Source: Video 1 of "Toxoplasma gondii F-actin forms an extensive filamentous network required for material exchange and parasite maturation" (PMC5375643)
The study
The authors examine what parasite actin does while Toxoplasma grows inside host cells (human foreskin fibroblasts). The parasites multiply together inside a membrane-bound compartment, the parasitophorous vacuole. The authors use a conditional knockout of the single actin gene, act1, and live imaging.

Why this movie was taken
It is a photobleaching (FRAP) test of whether material passes between parasites sharing a vacuole. These are act1 conditional knockout parasites, 72 h after excision of act1. The single grey channel shows a fluorescent protein in the parasites (called YFP in the figure legend, GFP in the text). One parasite in the vacuole is bleached with a 405 nm laser; the methods give three pre-bleach images, then one image per second. A companion movie shows parasites with normal actin. The printed clock runs from 00:00 to 01:32, apparently minutes:seconds. Scale bar 5 µm; the caption's 5 fps is probably playback speed.

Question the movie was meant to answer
After one parasite is bleached, how does fluorescence in it and in its neighbours change over time when actin is missing?

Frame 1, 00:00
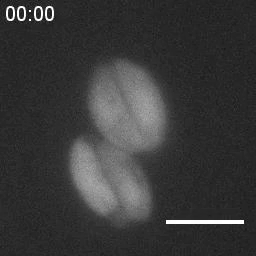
These Toxoplasma parasites are growing inside a fibroblast, in a parasitophorous vacuole whose membrane, like the host cell, carries no label here. Each parasite normally multiplies by endodyogeny, building two daughters inside the mother. From other work, daughters often stay joined at their basal ends through a residual body, giving a rosette in which cytosol is shared (PMC5477499). These parasites lost act1 72 h ago, so actin is probably largely depleted, and the experiment asks whether sharing survives. If cytoplasm is continuous, a bleached parasite should regain fluorescent protein while a connected neighbour loses it; if each is sealed, the bleached one should stay dark.

At this moment no parasite has been visibly bleached. At least four elongated bodies, each about 5–6 µm long, hold diffuse fluorescence, as expected for a soluble cytosolic reporter. They lie as two side-by-side pairs rather than a clear rosette, which fits disturbed organisation without actin, though one optical view of so few cells cannot establish it. Dark seams mark the boundaries within each pair. A faint round body, about 1 µm across, sits between the ends of the lower pair that face away from the upper pair. It is probably a residual body or a shed piece of cytoplasm, and whether it opens into either parasite cannot be seen. Dimmer material nearer the upper pair is probably the bleach target's other end, out of focus.

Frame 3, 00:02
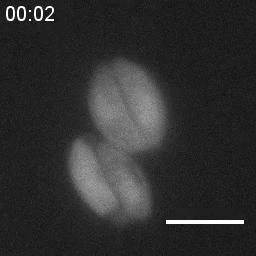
The parasites stay at a steady state over these two seconds. All the visible bodies keep their reporter, their shape and their relative brightness, and no cell has been selectively darkened. A slight overall dimming also affects the empty background, so it does not mean that any parasite is losing protein. By the methods, these should be the three pre-bleach images, which makes this the baseline.

A steady baseline cannot show whether the cells are connected. Reporter at similar concentration in joined cells would exchange equally in both directions with no net change, and sealed cells would look the same. Only bleaching creates the gradient that separates these cases. Soluble GFP-sized proteins in other cells diffuse across several micrometres within about a second or a few seconds, so the reporter should mix quickly inside one parasite. Transfer through a narrow bridge would probably be slower, limited by the neck.

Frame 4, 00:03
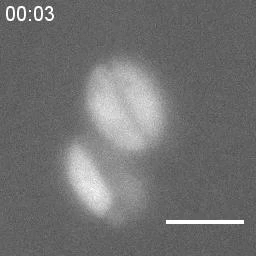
The bleach has now hit one parasite, the right-hand member of the lower pair, creating the gradient the experiment needs. Within one clock second its signal above background falls to about half, along its whole length; the remainder looks faint because the whole field has brightened. That remainder mixes reporter that escaped the laser with blur from bright neighbours, so the bleach is substantial but not complete. The laser destroys fluorophores rather than removing protein, so the cell outline and reporter molecules probably persist, now dark. The uniform loss fits either a bleach spot covering the cell or quick mixing of soluble reporter inside it. The cell's dimmer end fades too, so it was probably part of the same parasite.

Its partner and the upper pair stay bright, so no neighbour has visibly drained into it yet. The small round body at the lower pair's free ends also keeps its signal. It therefore escaped the laser and does not mix with the bleached parasite within a second. The apparent brightening of the neighbours comes with a raised background and a slight focus shift, not new reporter. One second cannot exclude a slow, narrow bridge; the test is whether the bleached cell recovers while a neighbour dims.

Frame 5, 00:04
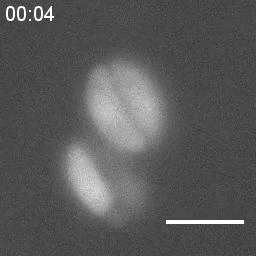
The bleached parasite has not measurably refilled in the first second after the bleach, and no neighbour has selectively lost reporter. All the cells dim together with the empty background, which also supports the earlier view that their brightening at the bleach was not new protein. Measured against that background, the bleached cell keeps about the same faint residue, while its partner and the upper pair keep their contrast.

This argues against a wide opening between the bleached parasite and its partner, because soluble reporter would already be moving down such a steep gradient. It does not exclude a narrow basal bridge: with a neck a few tenths of a micrometre wide, exchange would probably take ten seconds or more. The residue itself could be reporter that escaped bleaching or out-of-focus light from bright neighbours, so it is not evidence of transfer.

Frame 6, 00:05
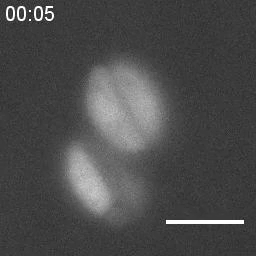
The bleached parasite still gains no detectable reporter two seconds after the bleach, and no neighbour selectively loses any. The whole field, empty background included, dims again by a similar amount, so the cells' drop is not loss of protein. Above that background, the bleached cell keeps its faint residue with no brighter end where reporter might be entering, and its partner remains the brightest cell.

The steep difference between these two touching parasites therefore persists, which again argues against a wide opening but is still too early to exclude a narrow one. Synthesis and maturation of new fluorescent protein take minutes or longer, so they could add little within this movie. Later recovery would more likely mean transfer, or bleached molecules returning from a reversible dark state, as YFP variants can do; only transfer would also make a neighbour dim.

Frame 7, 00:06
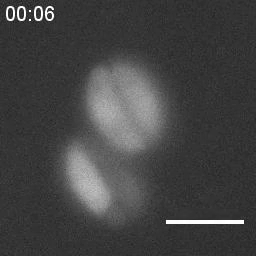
The system shows no visible change: three seconds after the bleach, the bleached parasite keeps only its faint residue, and its partner and the upper pair keep their reporter. The small further dimming again includes the empty background, so no cell has selectively lost protein.

The missing bright end noted at 00:05 is weaker evidence than it seemed. If a narrow neck limits exchange, each incoming molecule would probably spread through the few-micrometre cell faster than the next ones arrive, so the recipient would brighten evenly and the donor would dim evenly. The useful measure is therefore each whole cell's signal above background, and neither change is detectable yet. So far the bleached parasite behaves as if it is sealed or only very slowly connected. That fits lost sharing without actin, but three seconds is too short to decide, and only the companion movie can tie it to actin.

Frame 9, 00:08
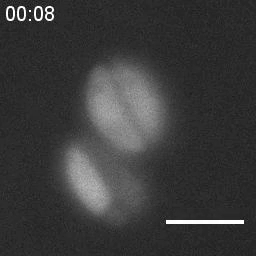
The bleached parasite remains dark five seconds after the bleach, with no net inflow of reporter that stands out from frame-to-frame flicker. The background and all the cells dim slightly again. Above that background, the bleached cell keeps a similar faint residue and its partner remains the brightest.

This begins to limit how fast any exchange could be. If two similar-sized parasites equalised with a time constant near ten seconds, the bleached one should by now have gained roughly a fifth of its partner's initial excess signal, which should be visible. A bridge that open is therefore unlikely, though one several times slower remains possible.

The partner and the upper pair also keep their relative brightness, so the partner is not draining selectively. That is weaker evidence: if all the cells shared one residual body, several donors could each lose a little. Recovery of the bleached cell itself is the more direct test.

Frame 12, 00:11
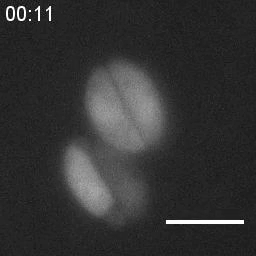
The bleached parasite still has not refilled eight seconds after the bleach, while its partner stays much brighter. If two similar cells were equalising with a time constant near twenty seconds, the bleached one should by now have gained about a sixth of the initial difference. No such gain stands out, so even a fairly narrow bridge is becoming less likely, though a slower one remains possible.

The cell edges and the seam between the upper parasites sharpen abruptly in the last second. This is most likely a focus shift, so the partner's slightly lower, broader signal should not be read as drainage. The sharper view shows reporter-poor boundaries along most of the upper pair's length, as expected for separate cell cortices, but cannot rule out a basal connection. The bleached cell's residue now has a clearer outline beside a dark gap, so some of it is probably unbleached reporter inside that cell, rather than only neighbours' blur.

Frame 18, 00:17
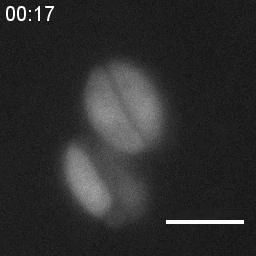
The bleached parasite remains far dimmer than its partner 14 seconds after the bleach, but its residue is no longer flat. Its brightest patch is about a tenth brighter than at 00:08, mostly a step that came with the sharper focus at 00:11, while the neighbours dim slightly. Counting that dimming, the bleached cell has regained at most about a tenth of what the laser removed. Two similar parasites equalising with a time constant near 20 seconds should by now have exchanged about a quarter, so that is unlikely. A time constant near 40 seconds would give about a seventh, too close to the focus step to exclude.

The small round body at the lower pair's free ends is now clearly outlined and keeps its reporter. It is not visibly draining into the bleached cell beside it, which fits a body sealed off from that parasite.

Each upper parasite keeps a brighter middle region throughout. Soluble reporter should mix within these cells in seconds, so this lasting pattern probably reflects a thicker mid-body, or reporter entering the nucleus, rather than protein still flowing between them.

Laser damage could also have closed a connection that existed before the bleach. Recovery in the companion parasites under the same bleach would argue against that explanation.

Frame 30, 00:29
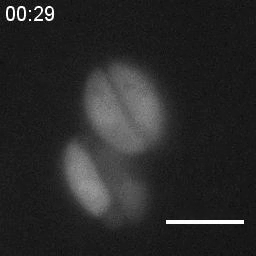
The bleached parasite remains far dimmer than its partner 26 seconds after the bleach, but it is not completely static. Since 00:11 its residue has risen by a few per cent while its partner and the upper pair have faded by a similar amount. Measured against those neighbours, it has gained up to about a tenth of what the laser removed. Part of this is blur, because the haze just outside the cells also strengthens relative to them. A very slow inflow would look the same, and so would bleached molecules returning from a reversible dark state, which GFP-type proteins can do (PMC4169462). The rise is about what an exchange with a time constant near 80 seconds would give, so that cannot be excluded yet. True transfer should continue; dark-state return should level off.

The partner is not draining selectively: it keeps its signal at least as well as the upper pair.

The residue remains concentrated in a rounded patch away from the upper pair, with fainter signal around it. The patch and the fainter parts rise together, so it does not look like a point of entry; it is probably a thicker or better-focused part of the cell, or perhaps its nucleus.

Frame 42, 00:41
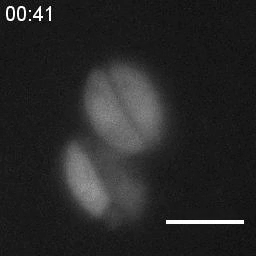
The bleached parasite has stopped gaining 38 seconds after the bleach. Its residue is no brighter than at 00:29, and relative to its neighbours it is level too, while its partner remains far brighter. If the small earlier rise were transfer, it should have continued, because most of the difference between the cells is still there. Levelling off so early fits focus change or a limited return of reversibly darkened molecules better than a bridge. Two parasites equalising with a time constant near 40 seconds should by now have exchanged almost a third of the initial difference, which is clearly more than appears. A time constant near 80 seconds is becoming doubtful, since it should have added about a twentieth since 00:29.

The partner and the upper pair dim slightly together. A shared loss with no further gain in the bleached cell fits gradual photobleaching by imaging, or focus drift, better than transfer. Such bleaching could hide a very small inflow, but the bleached cell is not gaining relative to its partner either.

The residue's patch keeps the same contrast with the rest of the cell, so it is neither spreading nor filling.

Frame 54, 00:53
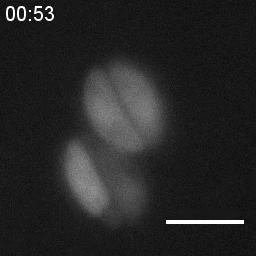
The bleached parasite stays on its plateau 50 seconds after the bleach. Its residue has dimmed slightly since 00:41, no faster than its neighbours, and its partner remains far brighter. Two similar parasites equalising with a time constant near 80 seconds should have exchanged almost another tenth of the initial difference since 00:29. The bleached cell's gain relative to its neighbours is at most a few hundredths, no more than the neighbouring haze shows, so exchange that fast is now unlikely. A time constant near 160 seconds cannot be judged yet. Because the bleached cell could refill from any joined neighbour, the plateau also argues against a shared residual body feeding it from the upper pair. The small round body beside it also keeps its reporter.

The lasting residue suggests that the laser did not tear the parasite open: soluble reporter would probably escape through a large rupture within seconds. This is only partial reassurance, since some residue may be bound protein or neighbours' blur.

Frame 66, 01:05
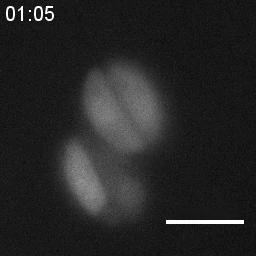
The bleached parasite remains on its plateau 62 seconds after the bleach. Its residue is slightly fainter than at 00:53, fading in step with its partner and the upper pair, and its partner remains far brighter. Two similar parasites equalising with a time constant near 160 seconds should have exchanged almost another tenth of the initial difference since 00:29. The relative gain is at most about a third of that, so exchange that slow is becoming doubtful.

Any return of bleached molecules from a reversible dark state is therefore small and finished early. A larger recovery in the companion parasites under the same bleach, with a neighbour dimming, would be hard to explain by photochemistry alone.

The test has limits: it follows a protein of about 27 kDa, so ions or small metabolites might still pass through a gap too narrow for it. Exchange over the hours of a division cycle is also untested.

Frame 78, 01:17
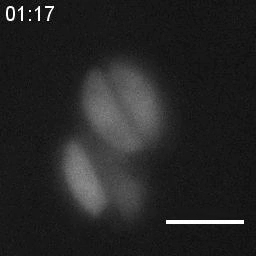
A small sealed body in the vacuole has abruptly lost its reporter. The round body about 1 µm across, which had lain between the free ends of the bleached parasite and its partner since the start, keeps a nearly steady signal through 01:10 and is gone at 01:11. It does not return by 01:17. The loss takes one second and removes only this body: the parasites' edges stay equally sharp and their signals continue their slow fade. A focus shift should have changed them too. The body most likely ruptured and spilled its soluble reporter, perhaps a residual body or cytoplasmic fragment made fragile by repeated illumination. A quick move out of the focal plane is possible but less likely.

The event also tests connection. Had this body opened widely into either parasite, that parasite should have leaked through it, yet neither drops. It was therefore probably sealed from both, as expected if basal connections are lost.

The bleached parasite itself is still not refilling 74 seconds after the bleach. An exchange with a time constant near 160 seconds should have added about a tenth of the initial difference since 00:29; far less appears, so exchange that slow is now unlikely.

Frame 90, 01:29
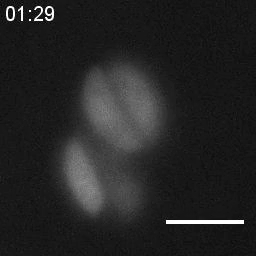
The bleached parasite remains isolated 86 seconds after the bleach, close to the end of the recording. Its residue has faded slightly further, along with its neighbours, and relative to them it is where it was at 00:29. An exchange with a 160-second time constant should have added about an eighth of the initial difference over that minute, so it is unlikely. One twice as slow would add less than a tenth, near what focus and imaging bleaching could hide.

The partner has also stayed brighter than the upper pair throughout, and has faded less than they have. It is therefore not paying for any recovery in the bleached cell. Freely joined cytosols should level out such a difference, so this hints that these cells are separate too, although cell thickness or focus could produce it.

The small round body lost at 01:11 has not reappeared, which supports rupture over a brief move out of focus.

Actin probably helps form or keep open the basal connections. In other work, losing them through myosin I or J goes with asynchronous division within a vacuole, and long actin inhibition partly breaks them (PMC5477499). This one vacuole shows isolation; only comparison with actin-containing parasites can show that actin loss causes it.

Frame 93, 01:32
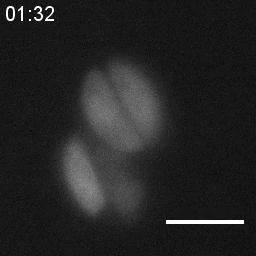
The bleached parasite ends the recording without refilling, 89 seconds after the bleach. It stays far dimmer than its partner, and the upper pair keep their reporter. The view sharpens at 01:32, most clearly at the upper pair's far ends, where the seam deepens. Overall signal barely changes, so this is most likely focus. The sharp view again supports separate cell bodies, but the seam stays shallow toward their other ends and the upper pair's own exchange was never tested.

Over the whole movie, the bleached cell lost about half its signal within one second. It then gained slightly relative to its neighbours, mostly before 00:30 and partly through focus and haze, and stayed level for the last minute. Its partner never dimmed selectively. In this vacuole, protein exchange is therefore absent or takes several minutes or more. The nearby round body, which kept its reporter through the bleach and lost it within a second at 01:11, was probably sealed from both parasites as well. Without actin, the parasites probably fail to build or maintain an open basal connection, but that cause rests on comparison with actin-containing parasites and on more vacuoles.

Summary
*Toxoplasma* parasites multiply inside a vacuole and often stay joined at their basal ends, so cytosolic protein can pass between them (PMC5477499). In other work, actin is linked to these connections; here act1 was excised 72 h earlier. At 00:00–00:02 at least four parasites, in two side-by-side pairs, held diffuse reporter at a steady level, and a faint round body about 1 µm across lay between the free ends of the lower pair. At 00:03 the laser removed about half of the signal of one member of the lower pair, along its whole length. The difference from its touching partner persisted to 01:32. The bleached parasite gained slightly relative to its neighbours, mostly before 00:30 and partly through focus and haze, then stayed level for a minute. The partner and the upper pair faded slowly, the partner least, as expected from imaging rather than drainage. At 01:11 the round body lost its reporter within one second while both parasites kept theirs, so it probably ruptured and was sealed from them. The bleached parasite therefore behaved as a sealed compartment, or one exchanging protein over several minutes or more. Without actin, the parasites probably fail to build or maintain an open connection.

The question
After the bleach, the targeted parasite stays much dimmer than its partner and no neighbouring parasite selectively loses reporter. Counting the neighbours' fading, its apparent gain since the bleach is at most about a fifth of what the laser removed. Nearly half of that arrives by 00:11–00:13, with a sharpening of focus, and almost none after 00:30. A bridge should have kept filling it. The small early gain could be focus, haze, a reversible dark state (PMC4169462) or a trace of transfer, and the movie cannot separate these. In the companion movie, parasites with actin form a rosette. There the bleached cell falls by about a third and regains roughly a third of that loss by about 30–40 s, while the adjacent parasite loses about 7%. That selective loss in a neighbour is what the knockout lacks. The companion's recovery is partial and its bleach shallower, so the contrast is real but modest in these two vacuoles. One bleached cell cannot separate actin loss from a connection that happened to be closed or was damaged by the laser; more vacuoles are needed.

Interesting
1. The small round body between the lower pair's free ends keeps its signal through the bleach, then loses it in one second at 01:11 with no change in focus or in either parasite. It is probably a sealed residual body or cytoplasmic fragment that lysed. Confidence is high that the signal was lost, moderate that it ruptured and low on its identity. A membrane or residual-body marker, with rapid imaging in depth, would test this and exclude movement out of focus.

2. The lower pair draws slightly apart after the bleach: the partner turns by about 7° and its flank shifts about 0.3 µm from the bleached cell's starting position, and the notch between the upper parasites' far ends deepens. Parasites without actin may be loosely tethered, but drift, focus or a response to the laser is possible. Confidence is low. Tracking unbleached knockout and control vacuoles in three dimensions would test it.

3. Reporter stays uneven: the partner remains brighter than the upper pair, and the bleached parasite's residue stays concentrated in one patch. Sealed cells could keep unequal levels, and the patch could be nuclear reporter, bound protein or a thicker region. Confidence is low. A volume-marking dye and a DNA marker would test both, and bleaching part of one parasite would show whether its reporter is freely mobile.

